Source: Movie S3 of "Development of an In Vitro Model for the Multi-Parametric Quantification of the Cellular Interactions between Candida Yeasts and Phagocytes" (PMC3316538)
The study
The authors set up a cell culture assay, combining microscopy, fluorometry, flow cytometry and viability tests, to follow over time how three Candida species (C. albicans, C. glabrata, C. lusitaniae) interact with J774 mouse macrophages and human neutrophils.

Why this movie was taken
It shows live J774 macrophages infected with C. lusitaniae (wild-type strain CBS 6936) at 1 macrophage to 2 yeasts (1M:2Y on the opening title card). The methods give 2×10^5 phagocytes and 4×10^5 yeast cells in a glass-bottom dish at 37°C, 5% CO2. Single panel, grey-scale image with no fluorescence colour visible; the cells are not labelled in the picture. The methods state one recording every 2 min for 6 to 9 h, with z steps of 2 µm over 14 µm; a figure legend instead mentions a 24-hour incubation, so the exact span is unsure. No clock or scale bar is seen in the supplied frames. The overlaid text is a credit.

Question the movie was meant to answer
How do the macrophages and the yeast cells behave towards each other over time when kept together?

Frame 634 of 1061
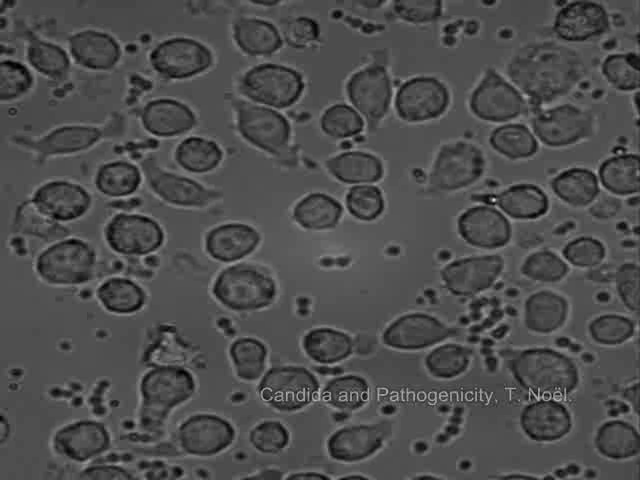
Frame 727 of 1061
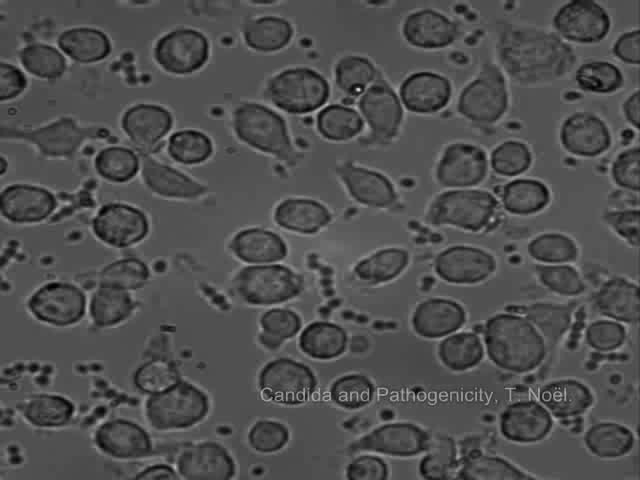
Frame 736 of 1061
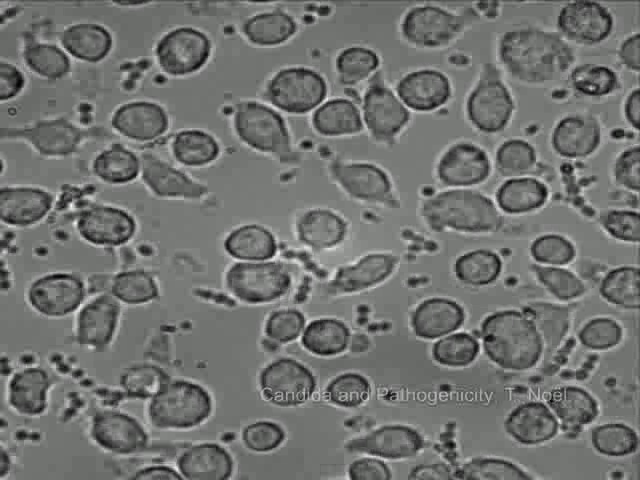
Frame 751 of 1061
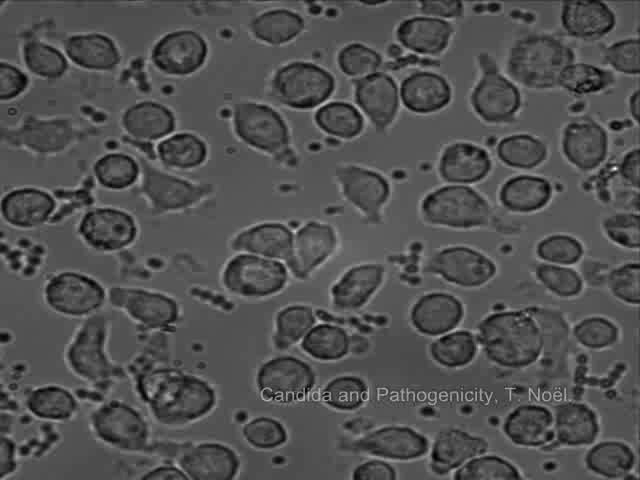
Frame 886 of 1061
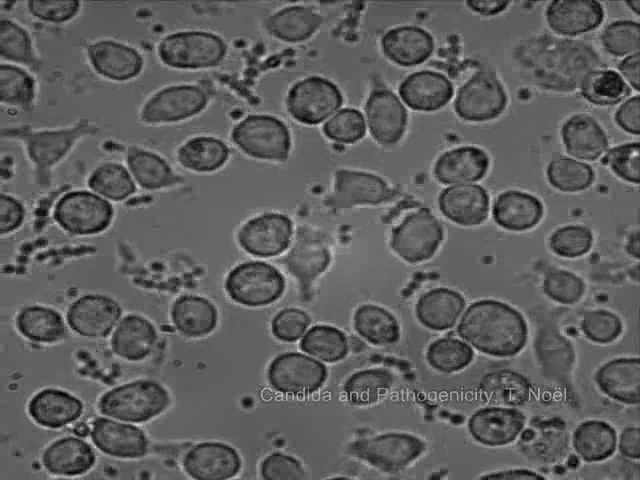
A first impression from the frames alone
One yeast row multiplies while a nearby yeast stays single or paired. Frames: the row stays at about four cells from 727 to 817, reaches about eight or nine by 848 and about a dozen by 878-886. Over about the same interval (736-886) a yeast near one spot in the same gap goes only from one to about two cells. Both share the same medium. Inference: C. lusitaniae cells may differ strongly in division state, for example lag, old mothers or damage from earlier macrophage contact. The row's pause followed by a near doubling would also fit synchronous budding of related cells. Recruitment of drifting yeasts into the row would instead make the apparent growth misleading.

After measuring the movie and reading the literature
One yeast multiplies beside one that does not
In one pair of free yeast cells lying side by side among macrophages, one cell grew into a chain of about ten over roughly two and a half to three hours while its neighbour stayed about the same size; the movie does not show why.

What this movie cannot test comes first: whether the quiet yeast is alive, why it does not grow, and how common such cells are. There is no viability or birth label and no yeast-only movie, and the claim rests on one pair.

Two free C. lusitaniae yeasts lie close together between macrophages. At frames 519-547 both are single and of similar size. One begins to bud at about 551-573 and becomes a drifting chain of about ten cells by 875-881. From 547 to 855 its dark area rises 3.9-fold in 158 min, a doubling time of 79 min at the stated 2 min per image. Over nearly the same stretch, 79 images and 156 min, the other shows no growth: 90 +/- 8 px, slope -0.0002 +/- 0.0002 per min. Identity is likely rather than proven. A second candidate lay within reach in 40 of 116 images, and after 857 the row crowds the lone cell and sizes scatter.

So the contrast the first reader saw is there for this pair. Its details hold less well. The row does stay near four countable cells from 745 to 815, but its area still rises 1.29-fold, so growth slows rather than stops: doubling is about 94 min there and 63 min afterwards, from few points. Synchronous budding is neither shown nor excluded. The lone cell's change into a pair looks like a small wandering satellite that comes alongside at 855-859 and parts again, though a hidden bud is possible. That satellite also nears the row and leaves, so one visitor cannot explain the row's growth.

The likeliest cause, by inference, is uneven return from stationary phase. The yeasts came from overnight cultures, and stationary inocula were preferred later in the study. Macrophage damage is possible; the lone cell was already outside macrophages by about 391, and its earlier history was lost (a check picture). Isolated dots over the field fall from about 39 to 6 per image, but sticking, engulfment and focus share in that, and tracking lost most singles within 26 min. The C. glabrata movie gave no clear repeat.

The paper reports chain formation and growth outside macrophages from this movie. Its figures are bulk values or stills; Fig S6 would not render. Uneven regrowth is already established in budding yeast, where up to about 80% re-entered division within 5 h of refeeding. What remains is a single example of a known kind, of low interest.

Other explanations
1. Lone cell divides but sheds its daughters (about 12%). For: the satellite is small and is near it at 823 and 855. Against: no bud is seen to form and leave; the satellite is first seen nearer the row (737-749, 803).
2. Lone object is a succession of cells, or debris (about 10%). For: 40 of 116 images have a second candidate within 30 px; pale fixed marks lie beside it. Against: steady size and contrast, and it moves a median 7 px per image while the marks stay put.
3. Row grows mainly by catching drifting yeasts (about 8%). For: the satellite comes near the row at 809, 831 and 851. Against: it leaves again, and is one cell against a 3.9-fold rise. Births were not labelled, so some capture is not excluded.
4. Macrophage damage (a sub-case of the main explanation, untested). For: about 40% of C. lusitaniae killed by 24 h with macrophages (Fig S7). Against: the lone cell is already free at about 391-439 (a check picture); earlier history could not be followed.
5. Synchronous budding of the row: not established, not excluded. Count stays near four over 745-815 and area growth is slower there (94 against 63 min, few points).

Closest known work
Nearest, passages opened: PMC8594939 (eLife 2021). Single S. cerevisiae cells: up to about 80% re-entered the cycle within 5 h of refeeding after 10 days in stationary phase, and divergent fates. Same: uneven return to growth. Differs: species, long starvation, microfluidics, no macrophages. Left as new: only one example in C. lusitaniae beside macrophages.
PMC8754142 (passages opened): lag differs between quiescent and non-quiescent yeast cultures; bulk, not single cells.
PMC9981703 (passages opened): C. glabrata inside macrophages becomes non-proliferating; the lone cell here is outside and another species.
PMC3316538 (source, passages opened): chain growth, no cell-to-cell growth difference found.
PMC7824483 (search listing only): aging in pathogenic yeasts, not opened.

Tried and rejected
Complete pause of the row: not supported, as area rises 1.29-fold over 745-815, though the count stays near four and growth is slower there. My earlier wording that synchronous budding was rejected is withdrawn. Lone cell becoming a pair: best read as a passing satellite. Automatic row track: failed on fixed dirt. First lone track: jumped to debris after 807, replaced by a darker-core criterion. Lone cell before about 391: track locked onto dirt (a check picture). Fraction of non-dividers: not measurable, most singles lost within 26 min. Repeat in the C. glabrata movie: no clear case.

